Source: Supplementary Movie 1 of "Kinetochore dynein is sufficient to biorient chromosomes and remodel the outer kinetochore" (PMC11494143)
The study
The authors use the one-cell C. elegans embryo to ask what each of the main microtubule-directed activities on mitotic chromosomes (the Ndc80 module, the kinetochore dynein module and the chromokinesin KLP-19) contributes to chromosome behaviour. They remove all of them, or leave only one, by RNAi and mutant transgenes, and film the chromosomes on the spindle.

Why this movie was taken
It is the control, with none of these activities removed, against which the perturbed embryos are compared. The embryo expresses GFP::H2b, which labels chromosomes, and GFP::γ-tubulin, which labels spindle poles; both are in the same channel, shown in grey. There is one panel. Each frame is a maximum intensity projection of 5 planes 1.5 µm apart, from a spinning disk confocal. The methods give one stack every 3 s for this type of recording; playback is 18 times real time. No clock or scale bar is visible in the frames supplied. The 12 chromosomes come from the two pronuclei (oocyte and sperm).

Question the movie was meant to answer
In an unperturbed embryo, how do the positions and orientations of the chromosomes relative to the two spindle poles change over time?

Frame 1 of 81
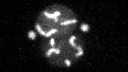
The one-cell embryo is about to assemble its first mitotic spindle around two sets of six condensed chromosomes, one in the oocyte pronucleus and one in the sperm pronucleus. C. elegans chromosomes are holocentric, meaning each builds a kinetochore along its whole length, so a chromosome's orientation matters as well as its position: at metaphase its long axis should lie across the spindle, with the sister chromatids facing opposite poles. In other work, kinetochore dynein captures the sides of microtubules and moves toward the pole, the Ndc80 module couples kinetochores to microtubule ends, and the chromokinesin KLP-19 is thought to push chromatin away from poles. This control shows what they achieve together.

The embryo is now in late prophase or at the very start of nuclear envelope breakdown. Unincorporated GFP::H2b still fills two abutting rounded nuclear volumes, so the envelopes are at least largely retaining it. The γ-tubulin-labelled centrosomes already sit on opposite sides near the pronuclear junction, setting the spindle axis. The chromosomes are compact rods, some bent or overlapping, so all 12 cannot be counted. They are scattered through both pronuclei at mixed angles, one pointing nearly at a pole, with no plate, as expected if spindle microtubules have had little access to them.

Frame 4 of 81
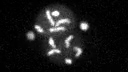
The pronuclear envelopes are now becoming permeable, and chromosomes are starting to move inward, probably because spindle microtubules are reaching them. Over about 9 s the unincorporated GFP::H2b dims and the pronuclear edges blur while the chromosomes stay bright, which points to leakage into the cytoplasm more than to bleaching. Residual haze shows that mixing is incomplete.

The poles barely shift, so the chromosomes are moving relative to them. In the upper pronucleus, one rod moves away from the right pole and another slides from the left toward the middle, while the rod closest to the left pole largely stays there. In the lower pronucleus, a bent chromosome also moves inward from the right, but its neighbours move little.

Growing microtubules or KLP-19 could be pushing from the nearer pole, or dynein pulling toward the farther one; these frames cannot separate them. Position is changing before orientation is resolved: the two moving upper rods still lie roughly along the pole-to-pole axis.

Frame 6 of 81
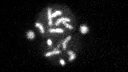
Chromosomes in both pronuclei keep moving inward, and a few are now starting to turn across the spindle. Over about 6 s, the chromosome on the right of the lower pronucleus and the one at its base shift toward the middle. The right pole drops slightly, tilting the spindle axis by a few degrees, but that small rotation would account for only part of their shift.

The long upper rod swings to nearly perpendicular to the axis, and the rod by the left pole steepens without leaving it. Others lag: the central upper rod and the lower-left rod still lie along the axis. So each chromosome is probably reoriented by its own microtubule contacts; the motor responsible cannot be told from this control.

A further rod appears in the upper pronucleus and a faint one in the lower, probably entering the imaged depth, making roughly six per pronucleus. The earlier incomplete count therefore probably reflected depth as well as overlap.

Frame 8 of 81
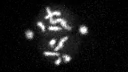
Chromosomes of the lower pronucleus are now converging on the spindle middle from both sides, so congression is under way while orientation is still unstable. In about 6 s, the two lowest chromosomes move leftward by about 5-7% of the pole-to-pole distance, the one at the base just crossing the middle. The compact one nearer the left pole moves the opposite way by nearly 8%. The poles hardly move, so opposing travel excludes drift or spindle rotation and fits forces acting on individual chromosomes from both poles.

The compact spots are probably rods seen end-on, and so already roughly across the spindle. Other rods are not: the lower-left and central upper rods lie along the axis, and the long upper rod tilts back from perpendicular. Its turn in my last note was therefore not a settled alignment; its microtubule contacts are probably lateral or short-lived.

Nuclear haze dims further, consistent with continuing permeabilisation. The faint lower rod now merges with the bent one, probably by overlap.

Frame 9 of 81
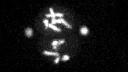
The chromosome that had lagged beside the left pole now congresses, so a chromosome can stay near a pole and then leave it abruptly. In about 3 s it moves inward by roughly 8% of the pole-to-pole distance and steepens across the spindle. The left pole itself shifts and rotates the spindle axis by about 3°, too little to explain that travel. With poles roughly 10 µm apart, as is typical at this stage, this is a few tenths of a micrometre per second, a speed compatible with either dynein transport toward the far pole or pushing by growing microtubules.

The central upper rod, which had lain along the axis, turns by nearly 30° with its centre almost fixed, so rotation need not accompany congression. Unequal forces along its holocentric kinetochore could produce that torque. Alignment remains uneven: the topmost group still includes axial rods, and the lower-left rod turns only slightly.

The bent lower structure now appears as two pieces beside the compact chromosome, through tilting in depth or separation of overlapping rods.

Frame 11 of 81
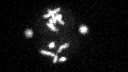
Chromosomes are now moving both ways, so congression is not a steady march inward. In the upper pronucleus, over about 6 s, the outermost right-hand rod retreats from the right pole by roughly 10% of the pole-to-pole distance and steepens, bunching that set. In the lower set, the compact chromosome and the long left-hand rod slip toward the left pole by about 6%, away from the middle. The spindle axis tilts by only about 2°, in a sense that would carry the lower set the other way.

Chromokinesin pushing from the left pole cannot explain that slip. Chromokinesin pushing from the right pole, dynein walking toward the left one, or shortening left-pole microtubules held by Ndc80 all could; the balance of forces on each chromosome is probably still fluctuating.

Orientation lags. The left-hand rod turns only slightly and still lies nearly along the axis, while the top axial rods tilt by about 20–25°. The two lower pieces now read as one bent rod, so they were probably a single chromosome partly masked by the compact one.

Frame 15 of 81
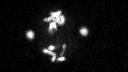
Reorientation across the spindle is now the main change, and it proceeds chromosome by chromosome while the poles stay about equally far apart. In the lower set, the right-hand rod turns from roughly 40° to 75° relative to the spindle axis, mostly in the last 6 s, with its centre barely moving between the poles. Its two ends therefore travel in opposite directions, as expected if different parts of one holocentric kinetochore engage microtubules from opposite poles. End-coupling by Ndc80 may be starting to contribute. The rod also fades, probably by leaving the imaged depth.

In the upper set, two rods come to lie side by side across the spindle, and the right-hand group swings about 4% toward the right pole before returning. Progress is not uniform: the topmost rod falls back toward the axis, and the left one still points poleward. The compact lower chromosome elongates slightly along the axis, so its presumed end-on alignment was not settled. The two sets remain separate, and the nuclear haze is nearly gone.

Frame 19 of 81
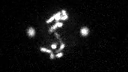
The chromosomes are still exchanging orientations rather than locking in. In the upper set, the two rods that lay side by side across the spindle do not hold: within about 3 s that pair rearranges into an oblique arm, then reads as a rod roughly 30–40° from the axis beside a compact, probably end-on one. I read them too early as aligned. In the lower set, the right-hand rod drops back from about 75° and wavers, while the left-hand rod steepens, then falls back to about 15°, its outer end slipping several per cent of the pole-to-pole distance toward the left pole. The poles keep their spacing and the axis turns only about 3°.

Such reversals suggest that most attachments are still lateral or turning over, before enough end-on, Ndc80-type coupling forms to stabilise biorientation.

Position is further along: the upper set now sits about midway between the poles. A faint, steep chromosome also appears between the two sets, probably entering the imaged depth, so the gap between parental sets is starting to fill.

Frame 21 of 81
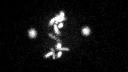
Congression and orientation both advance over these 6 s, though individual chromosomes still gain and lose alignment. The upper set draws in from both sides, shortening along the spindle axis from about 39% to 31% of the pole-to-pole distance while pole spacing holds. Its oblique rod swings past perpendicular to lie steeply across the spindle. In the lower set, the compact chromosome jumps about 6% toward the middle, nearly all in the last 3 s, and the bottom-right rod steepens.

The left-hand rod turns by about 40°, its poleward end swinging through the axis direction. The right-hand rod does the opposite: within 3 s it falls almost parallel to the axis, its outer end reaching toward the right pole, and stays there. Dynein on one end, or side-on binding to a microtubule bundle, could hold it so; biorientation could not.

The faint chromosome between the sets brightens but tilts back toward the axis, and now almost bridges the parental sets.

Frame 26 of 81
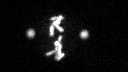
The chromosomes are now gathering into a loose plate, but it is not yet stable. Within about 6 s most form a narrow column midway between the poles. The faint chromosome bridging the parental sets turns from about 40° to steeply across the spindle, and stays steep. The right-hand rod stays nearly axial for about 3 s, then no longer protrudes; it has probably turned into the column, where overlap hides its identity. Pole spacing is unchanged.

One chromosome is left out on the left side. It is probably not the bright left-hand rod I had been following: two chromosomes lie there 3 s into the interval, and the outlier matches the fainter, steeper one, while a bright one appears at the foot of the column. The outlier stands nearly perpendicular while only about a third of the way from the left pole, then falls over some 9 s to about 20-25° from the axis, its inner end reaching the column. Lying across the spindle is therefore not proof of balanced biorientation; it probably lacked secure contacts with the far pole.

In the last 3 s the upper set splays open again, with an oblique rod angled rightward and a near-axial one at the top. Attachments there are probably still turning over.

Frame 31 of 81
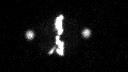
The spindle is now building a compact metaphase-like plate, with one chromosome still left out. Over about 9 s the splayed upper set folds inward, its extent along the spindle falling from about 27% to 16% of the pole-to-pole distance. It stays narrow for the next 6 s, and the gap between parental sets almost closes. That persistence suggests more balanced attachments, probably with growing Ndc80 end-coupling, though overlap hides individual orientations and the lower set broadens slightly at the end.

The outlier passes through the axis direction, visibly separates from the plate, swings to about 65° within 6 s, then falls back to about 50° as its inner end meets the plate again. Its centre stays at roughly 33–39% of the way from the left pole, so turning alone does not bring it in; secure far-pole attachment is probably still missing.

The poles gradually separate by about 5%. Cortical pulling, with sister kinetochores bearing tension, could explain this, as could levelling of the spindle in depth.

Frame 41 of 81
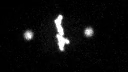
The last outlier has probably joined the plate, bringing all chromosomes to the spindle middle, but some are not yet stably biorientated. The outlier stands at about 75° within 6 s, falls back toward 50° in the next 3 s, still around 40% of the way from the left pole, and by 6 s later is no longer separate. Overlap hides its entry, but the lower plate broadens on that side. Its fall before this apparent incorporation suggests that a new far-pole contact mattered more than orientation.

Orientation still lags in places. The topmost rod bends almost onto the axis, then refolds within 3-6 s. On the left of the upper set, another chromosome then stands clear of the column for about 15 s, its free end switching from lower to upper, before it folds back in. On the right of the lower plate, a chromosome arm protrudes, folds in, and at the end points toward the right pole again; I cannot be sure it is always the same one.

Over 30 s the parental sets merge into one column, shorter by just over a tenth and within about 10° of perpendicular to the axis, while pole spacing grows another 7%. Gradual separation with chromatids still together fits increasingly load-bearing, probably Ndc80-coupled kinetochores resisting cortical pull; in kinetochore-defective embryos, poles separate prematurely (PMC6303103).

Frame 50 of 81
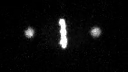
All chromosomes now form a compact metaphase plate, with position and orientation largely resolved together for the first time. The arm that pointed toward the right pole folds into the plate within 6 s and none reaches out that far again. Only small bumps come and go along the lower plate, and they flatten by the end. The plate's extent along the spindle falls from about 25% to 13% of the pole-to-pole distance, and its centre sits midway. Its length also shrinks by about 15%, mostly in the first 9 s, as chromosomes pack together or shift in depth. Overlap still hides individual rods, so full biorientation is inferred.

The poles meanwhile separate steadily by another 10% without splaying the plate or pulling it off centre. That fits sister kinetochores carrying opposed, balanced loads, probably through Ndc80 end-coupling, while cortical forces pull the poles outward. The sisters show no visible separation, so cohesin is presumably still holding them and this is not yet anaphase.

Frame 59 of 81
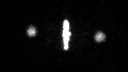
The embryo is holding a mature metaphase plate for these 27 s, with the chromosomes kept together midway between the poles. The plate keeps its length, while pole separation slows: the poles gain only about 3%, against 10% in the previous interval. This fits cortical pull being nearly balanced by biorientated, cohesin-linked sister kinetochores.

In the last 9-12 s the spindle axis tilts by about 5°, the right pole swinging somewhat farther than the left. The plate as a whole turns the same way by only about 2°, and part of that is its lower end straightening, so it lags behind the poles: the coupling probably allows some give at the kinetochores. In other work, cortical dynein rocks the spindle from around anaphase onset; this single swing could be an early sign, but similar small tilts occurred before.

Alignment still fluctuates slightly. The plate's lower end bends toward the right pole, then straightens, and a small mid-plate bump appears on that side only at the end. I see no sister separation, so this is not yet visible anaphase.

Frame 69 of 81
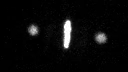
The spindle is now rocking about a metaphase plate that stays intact. Over the first 15 s of this 30 s interval its axis swings back by about 6°, reversing the tilt in my last note. It holds there briefly, then swings the other way by about 8°, mostly in the last 6 s. This reversal strengthens the case that the earlier tilt was early rocking. It fits cortical dynein pulling alternately on astral microtubules from opposite sides. The right pole travels farther, which suggests it is the posterior one, where these forces are known to be stronger.

The plate turns with the poles, and through the final swing by nearly the same angle. It stays midway between them, so its kinetochores are probably firmly coupled to both poles. The mid-plate bump is absorbed within 9 s, leaving smoother edges.

Pole spacing fluctuates by only about 2%, with no net gain, so elongation has paused. Cohesin presumably still holds the sisters, which have not visibly separated.

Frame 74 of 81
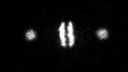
The embryo has entered anaphase: sister chromatids separate nearly synchronously along the whole plate. Over the first 6 s the plate stays single; it then widens, splits lengthwise within 3 s, and is two parallel sets by the end. Two narrow contacts, probably residual links or overlap, clear in the final 3 s. Presumably the anaphase-promoting complex has released separase, which cleaved cohesin. No chromatin lags, strongly supporting the biorientation I could only infer earlier. The sets also share the same bend, as expected for sisters just parted.

The paused pole separation resumes with the split, gaining about 5%. The sister sets now lie roughly 12% of the pole-to-pole distance apart, yet their distance to the nearer pole shortens little once the plate's thickness is considered. Pole separation therefore probably supplies much of the movement, consistent with the limited anaphase A known in this embryo. Cortical dynein may be driving it, with central-spindle microtubules pushing the sets apart. The axis also swings back by about 7°, mostly before the split, so rocking continues.

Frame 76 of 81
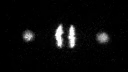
The sister sets keep moving apart as two coherent units, and their distance widens steadily from about 11-12% to 17% of the pole-to-pole distance in 6 s. Each chromatid's kinetochore runs along its length, so the set advances as one broad front: no bridge or laggard spans the now clear gap.

The sisters part faster than the poles do. Pole separation, up about 4%, accounts for a little over 60% of the widening. The rest comes from each set moving about 1% of the spindle length closer to its own pole. This is close to measurement error over 6 s, and too small to say whether the share changes within the interval, but it would fit a modest anaphase A. In other work, chromosomes of this embryo do move poleward in the first 50 s of anaphase, although pole separation dominates (PMC12621997). Elongation of the central spindle is probably pushing the sets apart too.

The left set bows toward its pole while the right one straightens, so the shape the sisters shared is being lost as they respond to separate forces. The axis turns only about 2°, while poles and chromatids shift sideways together, through cortical pulling or whole-embryo drift.

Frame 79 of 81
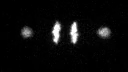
The embryo is now carrying its two sister sets apart through two nearly equal movements. Over 9 s they separate from about 17% to 23% of the pole-to-pole distance. Pole separation, up about 3.5%, accounts for roughly half of the extra distance; the other half comes from each set ending about 1.5% of the spindle length closer to its own pole. The approach is similar on both sides and continues from the previous interval, so an anaphase A-like contribution is now clearer than measurement error. Cortical dynein probably pulls the poles outward while central-spindle microtubules push the sets apart; the movie cannot divide the work between them. The sisters slow toward the end while the poles keep nearly the same pace, as expected if the poleward movement is fading first.

Rocking continues: the axis tilts by about 2°, then swings back by about 3° in the last 3 s, largely through the right, presumably posterior, pole. The chromatid sets turn with it, so they probably remain coupled to their poles. The left set keeps a poleward bulge and the right one becomes kinked, suggesting uneven local forces, yet no chromatin trails between them.

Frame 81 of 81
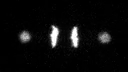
The embryo ends the movie in mid-anaphase, its sister sets now carried apart mainly by spindle elongation. In 6 s they separate from about 23% to 25-26% of the pole-to-pole distance. The poles gain about 3%, enough for roughly four-fifths of the added distance, while the sets barely approach their poles. The poleward approach therefore seems to be ending. Over the 21 s since the sets separated it nevertheless brought each about 6-8% closer to its own pole, more than measurement error, and pole separation supplied about 60% of the widening. Both poles and both sets also shift sideways together by about 6% of the spindle length with about 1° of tilt; this could be cortical pulling or embryo drift, but is not rocking.

The left set's upper tip now bends toward its pole and the right set keeps its kink, probably reflecting uneven local forces or drag. No chromatin bridges the gap.

Across the control, then, chromosomes congressed by individual, reversible movements, and orientation often lagged behind position. Both resolved in a compact plate, and the clean segregation supports biorientation. Which motor dominated each step needs the perturbed embryos.

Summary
Twelve holocentric chromosomes must reach the spindle middle and turn across it, so that sister chromatids face opposite poles. Taking 3 s per frame, condensed chromosomes begin scattered in two pronuclei between separated centrosomes (0 s). As the envelopes become permeable (about 9 s), individual chromosomes move inward, slip back, turn and lose alignment. By about 75 s most form a loose column, with one outlier nearer the left pole. It probably joins by 120 s, and a compact plate forms by about 147 s. Between 75 and 204 s the poles separate by just over a quarter while the plate stays central, so sister kinetochores probably carry balanced load. The spindle starts rocking late in metaphase. At about 213-219 s sisters part nearly synchronously, without visible bridges or laggards. Until 240 s pole separation supplies about 60% of their further separation; the rest comes from each set moving 6-8% closer to its pole, fitting the modest anaphase A reported for this embryo (PMC12621997). From other work, dynein, KLP-19 and Ndc80 probably contribute to alignment; this control cannot apportion their roles.

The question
The movie answers this clearly for the chromosomes as a group, but only partly for each one. Positions start scattered and converge on the middle by individual, reversible movements (frames 1-26). Orientations start mixed and keep changing: rods turn across the spindle, then fall back toward the axis (frames 8-31). Orientation often lags behind position, though the outlier reverses that order (frames 23-41). Both resolve in the compact plate (frames 50-69), and the clean sister split (frames 72-81) supports biorientation. Overlap hides rods within the plate, and projection hides tilt in depth, so complete tracks cannot be drawn from this single embryo.

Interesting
1. Chromosomes also gather toward the spindle axis. The plate's length falls by over a third between frames 26 and 69 while the spindle lengthens. Microtubule bundling or chromosome packing could draw them in. I am confident of the shortening, but rods redistributing in depth could contribute. Full-depth stacks viewed down the spindle axis would test this.

2. Parental sets stay visibly separate until about 90-120 s, although nuclear haze is largely lost much earlier. In other work, remnant membranes persist between the parental chromosomes until about 30 s before anaphase, after alignment (PMC8956289). Here the sets already abut about 100 s before sisters part, so contact may precede true mixing. The gap is clear; whether membrane or simply distance sets its duration is a guess. A membrane marker with parent-specific histone tags, and altered lamina disassembly, would separate these.

3. The outlier stands nearly across the spindle while still only a third of the way from the left pole, then falls back (frames 23-41). Such orientation may be transient, without balanced far-pole attachment. I am moderately sure, given the projection; which earlier chromosome it was is uncertain. Three-dimensional tracking with microtubule and Ndc80 markers would test it, as would comparison with Ndc80-depleted embryos.

